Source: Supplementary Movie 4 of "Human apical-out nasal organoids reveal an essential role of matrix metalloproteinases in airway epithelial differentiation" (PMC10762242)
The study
The authors grow human nasal epithelial progenitor cells, taken from nasal tissue of patients with chronic rhinosinusitis, as organoids in a hydrogel of collagen type I, alginate and hyaluronic acid. The cultures get growth medium to day 10, then differentiation medium to day 24. The authors ask how the epithelium develops and how it interacts with the surrounding gel.

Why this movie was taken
It is part of the basic description of the organoids late in culture (the text cites it for days 18 to 24; the exact day is not given). No inhibitor treatment is mentioned for it. It is a single-panel, unstained, grey transmitted-light view, with one organoid filling much of the field and part of another body at the upper right. The methods say such recordings were made with the Sisson-Ammons Video Analysis system. There is no printed clock or scale bar; the frame rate, real duration and scale are not stated.

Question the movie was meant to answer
Do organoids at this stage show ciliary activity, and if so, where on the organoid and what does the motion look like?

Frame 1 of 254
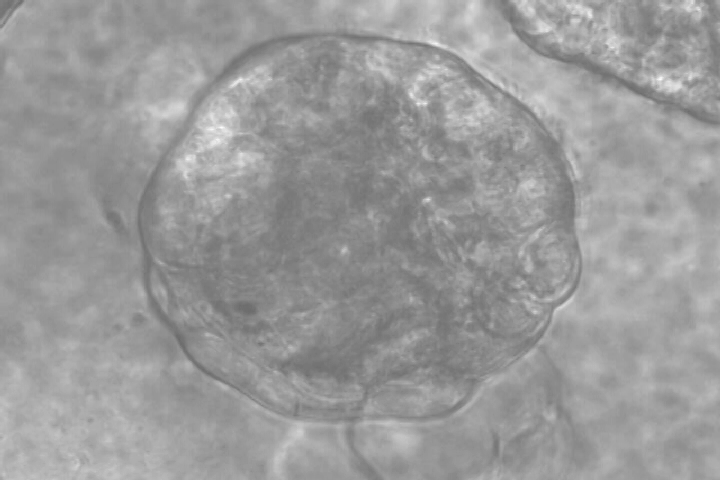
Nasal epithelial progenitors have built this organoid, a compact body with a smooth, sharply bounded outer surface and a dense, mottled interior in which no single open lumen can be made out. In the nose, basal progenitors give rise to secretory cells and multiciliated cells. Each multiciliated cell carries a few hundred motile cilia on its apical face, and dynein motors slide the microtubule doublets of each cilium so that it bends, typically around ten times a second, to move mucus. In many matrix-embedded airway organoids the apical face lines an internal lumen, so where the cilia sit also reports how the epithelium is polarised.

Here the flank facing the neighbouring organoid carries a faint fringe of short, fine projections just outside its border, which fits cilia pointing outward and thus an apical face turned toward the surroundings. The facing edge of the neighbour looks bare. Along the opposite margin the organoid has clear, thin-walled compartments divided by partitions, probably fluid-filled pockets or swollen cells, and a rounded lobe bulges beside the fringed flank.

The contrast is unstained, so cell types are inferred from form. One still frame cannot show beating; the coming frames test whether the fringe moves rhythmically, and whether cilia also beat inside.

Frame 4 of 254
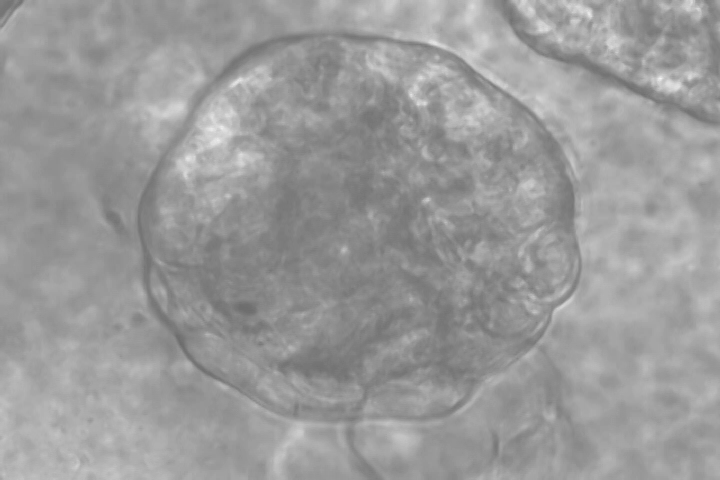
The cilia on the outward-facing flank are probably moving: the fringe changes shape within three frames while the organoid's border, the rounded lobe and the clear compartments stay in place. Short projections that stood out individually from the flank facing the neighbour in the first frame are less distinct in the next, and then give way to a smoother, paler band hugging the surface. Sway of the whole organoid or drift of the gel would have shifted the border too, so the movement belongs to the projections themselves. This fits dynein-driven bending that sweeps cilia toward and away from the surface, and supports an apical face turned outward here.

The whole image also softens slightly after the first frame, which may exaggerate the loss of fine detail. No return stroke can be followed yet, so rhythm and beat direction remain open. The mottled interior shows no clear local movement, leaving internal cilia undemonstrated.

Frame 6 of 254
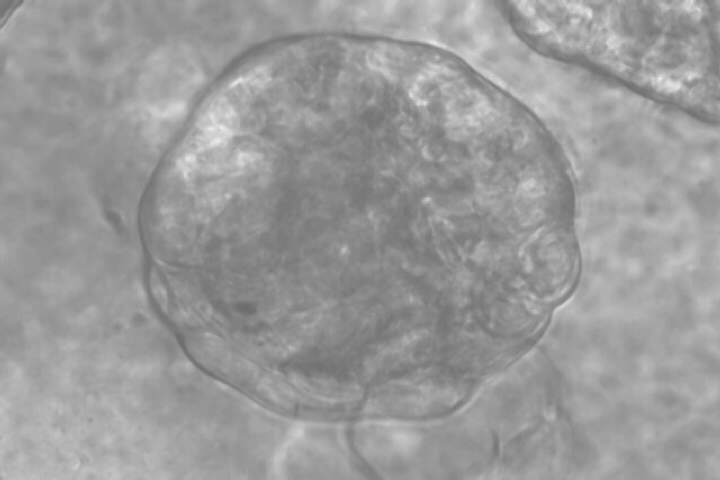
The outward-facing cilia appear to be swinging back. The smooth band they formed against the flank breaks up over two frames, and short, slanted projections stand off the surface again just above the rounded lobe. This is the return movement missing from the last note. A fringe that flattens and then lifts again fits a bending cycle, in which dyneins on opposite sides of each axoneme take turns driving the stroke, better than projections passively pushed one way. One return does not establish a rhythm, and the intermediate frame is grainier, so the finest streaks there are unreliable.

Fine streaks also rise off the facing edge of the neighbouring organoid, which looked bare in the first frame. The neighbour therefore probably carries outward cilia too, now lifting. The cell borders beneath and the lobe hold still, so the motion belongs to the projections. Cilia moving this freely probably have a thin layer of fluid or soft mucus between the epithelium and the gel, though no such layer is resolved. The interior still shows no convincing ciliary motion.

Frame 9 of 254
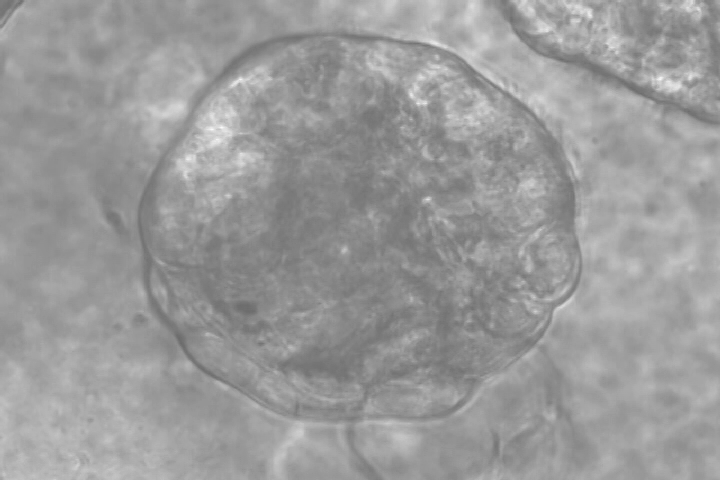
Cilia now show themselves along a longer stretch of the outward-facing surface. Farther up the flank from the lobe, where the border looked almost smooth, small tufts lift off over these three frames and stand clear by the last one. Just above the lobe, the fringe stays closer to the surface with only faint streaks. Neighbouring patches therefore seem to be at different points of their stroke, as expected when each multiciliated cell drives its own cilia. Whether the patches are coordinated into a travelling wave cannot be judged from so few frames.

The neighbour's facing edge carries cilia as well: a comb of fine, slanted streaks stands clearly off its border partway through these frames, then begins to sink back. The rise and fall spans several frames, sharp and soft alike, so the alternating image sharpness does not explain it. Two organoids growing side by side thus both turn ciliated faces toward the gel between them. The epithelial borders and the lobe stay still, and the interior still shows no clear beating.

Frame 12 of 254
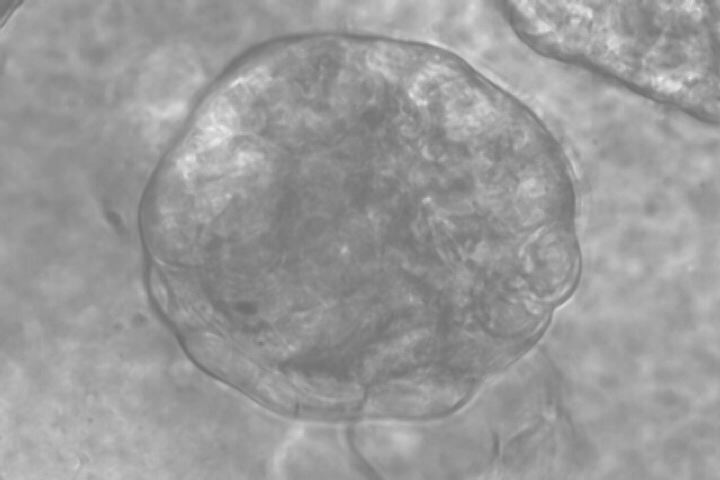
The outward cilia keep cycling, and patches along the flank have changed places in their stroke. The tufts that stood clear on the upper flank lie down over these three frames, leaving a smoother border there. Midway along, fine projections with dark tips gather into a pale, continuous band against the surface, while just above the lobe the fringe now reaches a little farther out.

The banded, swept-down shape seen early in the movie has therefore returned after an upright phase, which favours repeated, dynein-driven bending over a single displacement. Each patch probably holds the cilia of one or a few multiciliated cells, whose strokes are coupled through the shared fluid. I cannot follow a wave passing from one patch to the next, and fast beating sampled at an unknown frame rate could look slower or even reversed.

On the neighbour, the comb of streaks sinks back and is gone by the latest frame, completing a lift and fall of its own within about eight frames. This matches a ciliary stroke there too. Both organoids' borders and the main interior hold still.

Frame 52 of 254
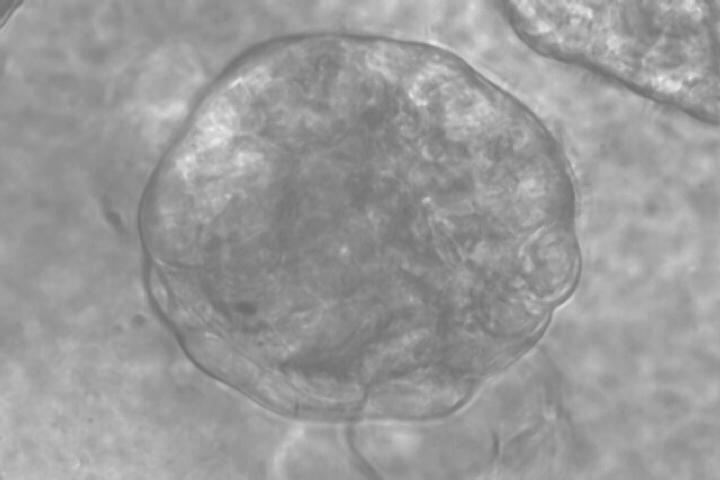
The multiciliated cells on the outward-facing flank are still beating after forty frames, so this is sustained activity rather than a brief twitch. Their cilia alternate between a pale band swept along the mid-flank and a looser fringe of short projections reaching toward the gel; by the latest frame, fine projections again stand out just above the rounded lobe. The patches keep different times: the upper flank cycles every eight frames, the mid-flank every nine to ten. The neighbour's cilia also beat every eight frames or so. The frame rate is unknown, so I cannot give a frequency in hertz.

The organoid neither turns nor drifts, but its whole body rocks by about 0.2% of its diameter, back and forth, while the gel stays still. The neighbour rocks too, with a different time course, so this is not the stage shaking; the cilia probably supply the push. In other work, nasal spheroids free in liquid can be spun by their cilia (PMC5364668). Here the gel probably restrains the epithelium, leaving a slight tremor. Beating inside remains undemonstrated.

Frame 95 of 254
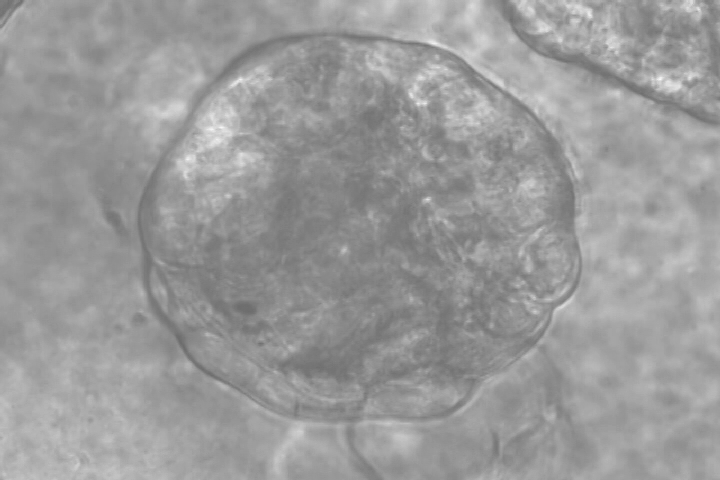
The outward-facing multiciliated cells keep beating in the same places, and nothing about the tissue has visibly changed over these many cycles. In the frames just before this one, a tuft on the upper flank arches off the surface, stays raised for a few frames, then settles. Lower down, the pale band of swept cilia sharpens as that tuft falls. One such cycle takes about nine frames, though undersampling could disguise the true rate. The stretch nearer the organoid's top repeats every eight, so neighbouring patches slide in and out of phase and cannot belong to one locked wave.

Steady beating implies that these cells are keeping their dyneins supplied with ATP, probably from mitochondria just beneath the apical surface. The gel texture beyond the fringe stays put, but a small speck near the fringe creeps away from the organoid, so some material there is loose.

A patch within the organoid's outline, between its top and the compartmented margin, also flickers about every eight frames, distinct from the slower rocking of the body. It may be cilia seen face-on above or below the organoid, or cilia in an internal pocket; its depth is unresolved.

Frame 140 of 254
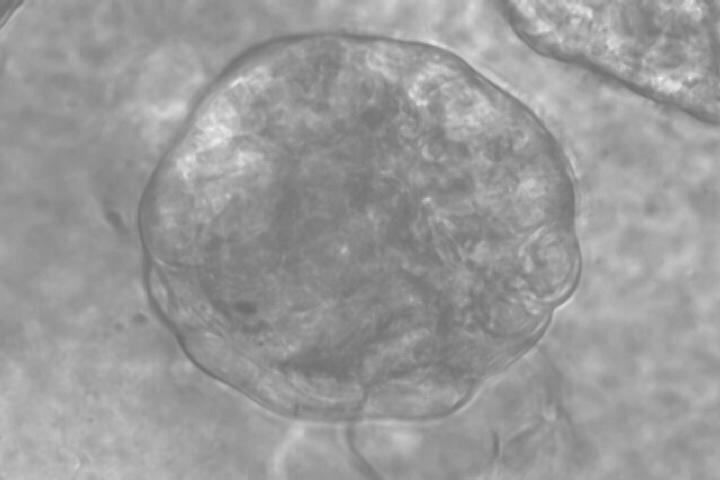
The multiciliated cells are still beating in the same stretch of the flank facing the neighbour, with no visible change in the tissue or in the extent of the ciliated surface. A tuft on the upper flank lifts as a dark, slanted brush, then lies down within about three frames, while cilia just below it form the pale band again. Fine projections then show nearer the organoid's top, so patches still take turns, but one such sequence does not establish a travelling wave.

The compartmented margin opposite shows no comparable fringe, suggesting that ciliated cells are unevenly distributed. Cells there may be secretory, basal or immature, though cilia outside the focal plane would be missed. Since building motile cilia takes days in other airway cultures, an unchanged pattern is expected in a short recording.

A larger blurred spot in the gel stays fixed, but a small speck near the fringe now lies about one fringe height from where it began. Loose material there fits fluid or softened gel beside the cilia, moved by diffusion or weak stirring; no fast stream appears. The patch within the outline still flickers every eight frames, at unresolved depth.

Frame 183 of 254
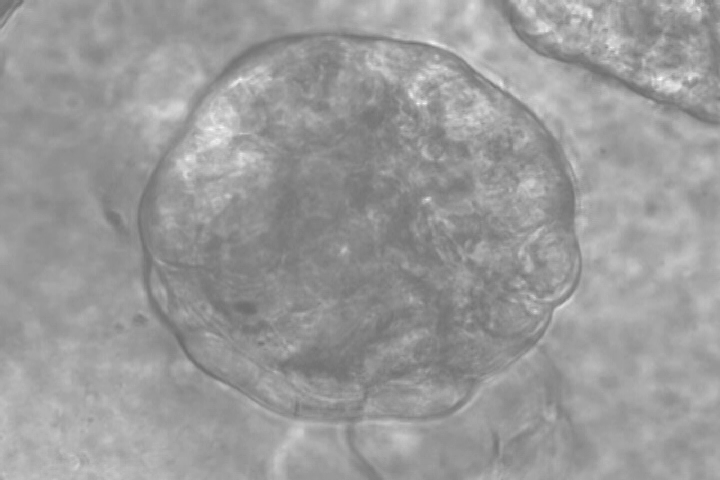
The multiciliated cells keep the same active stretch of outward-facing surface, and the tissue shows no lasting change. A tuft on the upper flank stands off as a dark brush, subsides, then rises again about ten frames later and settles. In between, fine projections show just above the lobe and nearer the organoid's top. That spacing is close to the nine-frame cycle seen before, suggesting a steady rhythm set by dynein switching within the axonemes, although undersampling could still hide a faster beat.

The unchanged outward beating is notable because epithelia embedded in collagen usually place their basal, integrin-bearing side against the matrix; in MDCK spheroids and human enteroids, blocking β1 integrin flips them apical-out (PMC6391775). Here the ciliated cells probably have little adhesive contact with the gel locally, perhaps across a fluid gap, but polarity markers would be needed to test this.

The neighbour's cilia have beaten regularly every eight frames. One bright pulse beside its border repeats into the late 170s, then weakens. The lobe and compartments hold their shape, and the flickering patch within the outline continues.

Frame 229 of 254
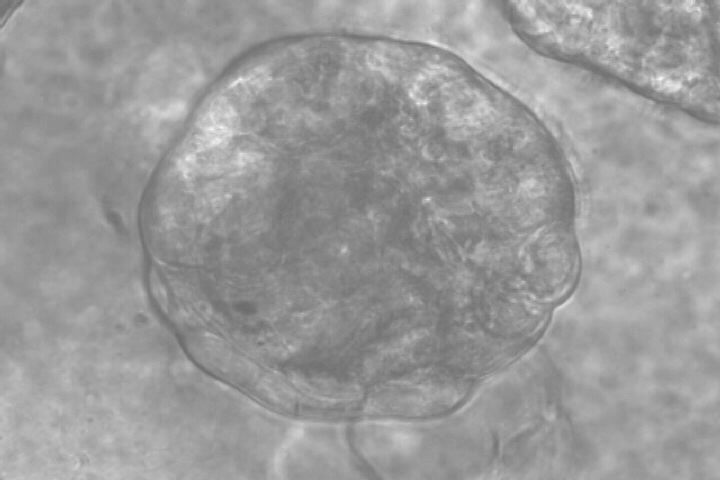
The multiciliated cells are still beating along the same outward-facing stretch, with no lasting change in the tissue, and patches appear to take turns in spatial order. A tuft on the upper flank stands up first, raised projections then show along the mid-flank over the next few frames, and the fringe just above the lobe becomes distinct. Meanwhile small projections rise nearer the organoid's top, and the upper-flank tuft returns about ten frames after its first appearance.

The order has two directions. Along the mid-flank, raised cilia shift toward the lobe; in the stretch nearer the top, they shift the opposite way on every cycle. Each shift covers only about one fringe height before timing is lost, so it may be the sweep of individual strokes or a very short metachronal wave. The two stretches also cycle at different rates, which rules out one wave along the whole flank. Undersampling could reverse both apparent directions.

The neighbour's cilia keep beating every eight frames, with weaker pulses at one spot. The border, lobe and compartments hold their shape while the body keeps its slight rocking. The patch within the outline still flickers.

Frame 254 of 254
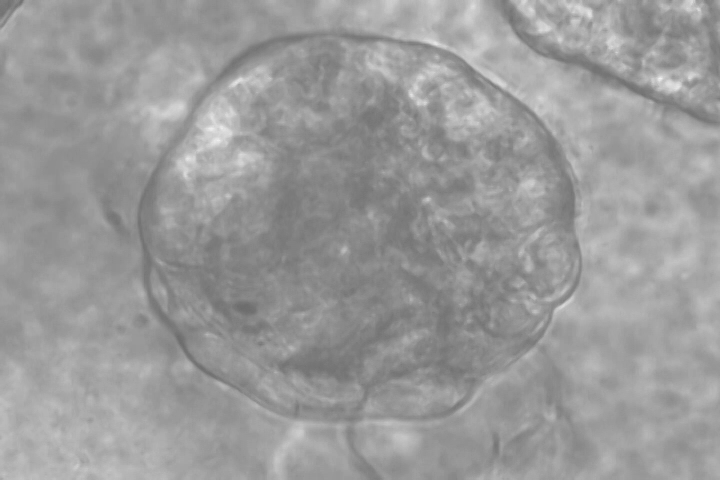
The multiciliated cells beat to the end of the recording, on the same outward-facing stretch and with no lasting change in the tissue. In this last cycle a tuft arches off the upper flank, small projections then rise nearer the organoid's top as the mid-flank cilia settle into the pale band, and fringe shows again just above the lobe. The tuft peaks about ten frames after its previous peak, in line with the earlier spacing, and is re-forming as the movie ends.

Raised cilia still shift toward the lobe along the mid-flank and toward the top in the stretch above it. Separate patches with their own rates and directions, coupled only locally through fluid, fit better than a single wave. The small speck beyond the fringe has returned close to where it began, so its wandering shows loose material but no net flow.

The movie therefore shows sustained, patchy ciliary beating on the outer faces of this organoid and of its neighbour, implying working axonemes and locally apical-out polarity. The gel probably restrains both. Frequency in hertz, net flow and the depth of the flickering patch within the outline remain unestablished.

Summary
Nasal progenitors built a dense organoid whose multiciliated cells beat on the surface facing the gel and the neighbouring organoid. Dynein-driven bending swept their cilia down into a pale band and lifted them into short tufts, first followed over frames 1 to 12 and still repeating at frame 254. Activity was strongest along the flank above the lobe and continued more weakly over the organoid's top. Patches kept their own rates: about eight frames per cycle on the upper flank, nine to ten along the mid-flank. Raised cilia shifted toward the lobe on the mid-flank but toward the top in the stretch above it, each over only about one fringe height, so no single wave ran along the flank.

The neighbour carries outward beating cilia too. Fine streaks rise off its border and sink again every eight frames; they are clear at frames 6 to 9 and recur to the end. Both organoids kept their places, but each rocked slightly, the main one by about 0.2% of its diameter, while the gel stayed still. The cilia probably drive this rocking and the gel limits it. Real times are unknown; only frame counts can be given.

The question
Yes, these organoids show ciliary activity. It lies on the outer face of the main organoid, along the flank above the lobe and over the top, and on the neighbour's facing edge. The motion is a sustained, repeating sweep and lift, with a cycle of about eight to ten frames on the main organoid and mostly eight on the neighbour, slower at one spot, unless undersampling disguises it. A patch inside the main organoid's outline also flickers about every eight frames, apart from the body's rocking; these may be cilia seen face-on at its upper or lower surface, or in an internal pocket. The movie answers presence and outward location clearly, but motion only partly: frequency in hertz, true stroke direction and net flow are not established, and internal cilia are neither shown nor excluded.

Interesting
One spot on the neighbour loses its strong pulse after about frame 178, yet cilia there still beat every eight frames at lower amplitude, and other stretches of the same edge do not change. A local change of stroke or phase, or a tilt out of focus, is likelier than arrest. Longer calibrated high-speed recordings with focus control would test it. Nasal spheroids from healthy donors beat at about 9 Hz in other work (PMC5364668); eight to ten frames per cycle would match that only at roughly 75 to 90 frames per second.

Cilia face outward although collagen usually favours basal contact. Local apical-out polarity with fluid or softened gel beside the cilia is likely: a small speck near the fringe wandered about one fringe height and came back, while a larger spot and the gel texture stayed fixed. Staining acetylated tubulin, ZO-1, integrin β4 and laminin, plus tracer beads outside the surface, would test both.

The clear, partitioned compartments opposite the ciliated flank show no fringe. They could be fluid-filled pockets or swollen cells, suggesting regional specialisation; confidence is low, since one focal plane can miss cilia. Three-dimensional staining for MUC5AC, KRT5 and FOXJ1, with a membrane dye and forskolin-induced swelling, would distinguish secretory, basal and ciliated regions and fluid-transporting compartments, and would show whether the flickering patch lies inside or on the surface.

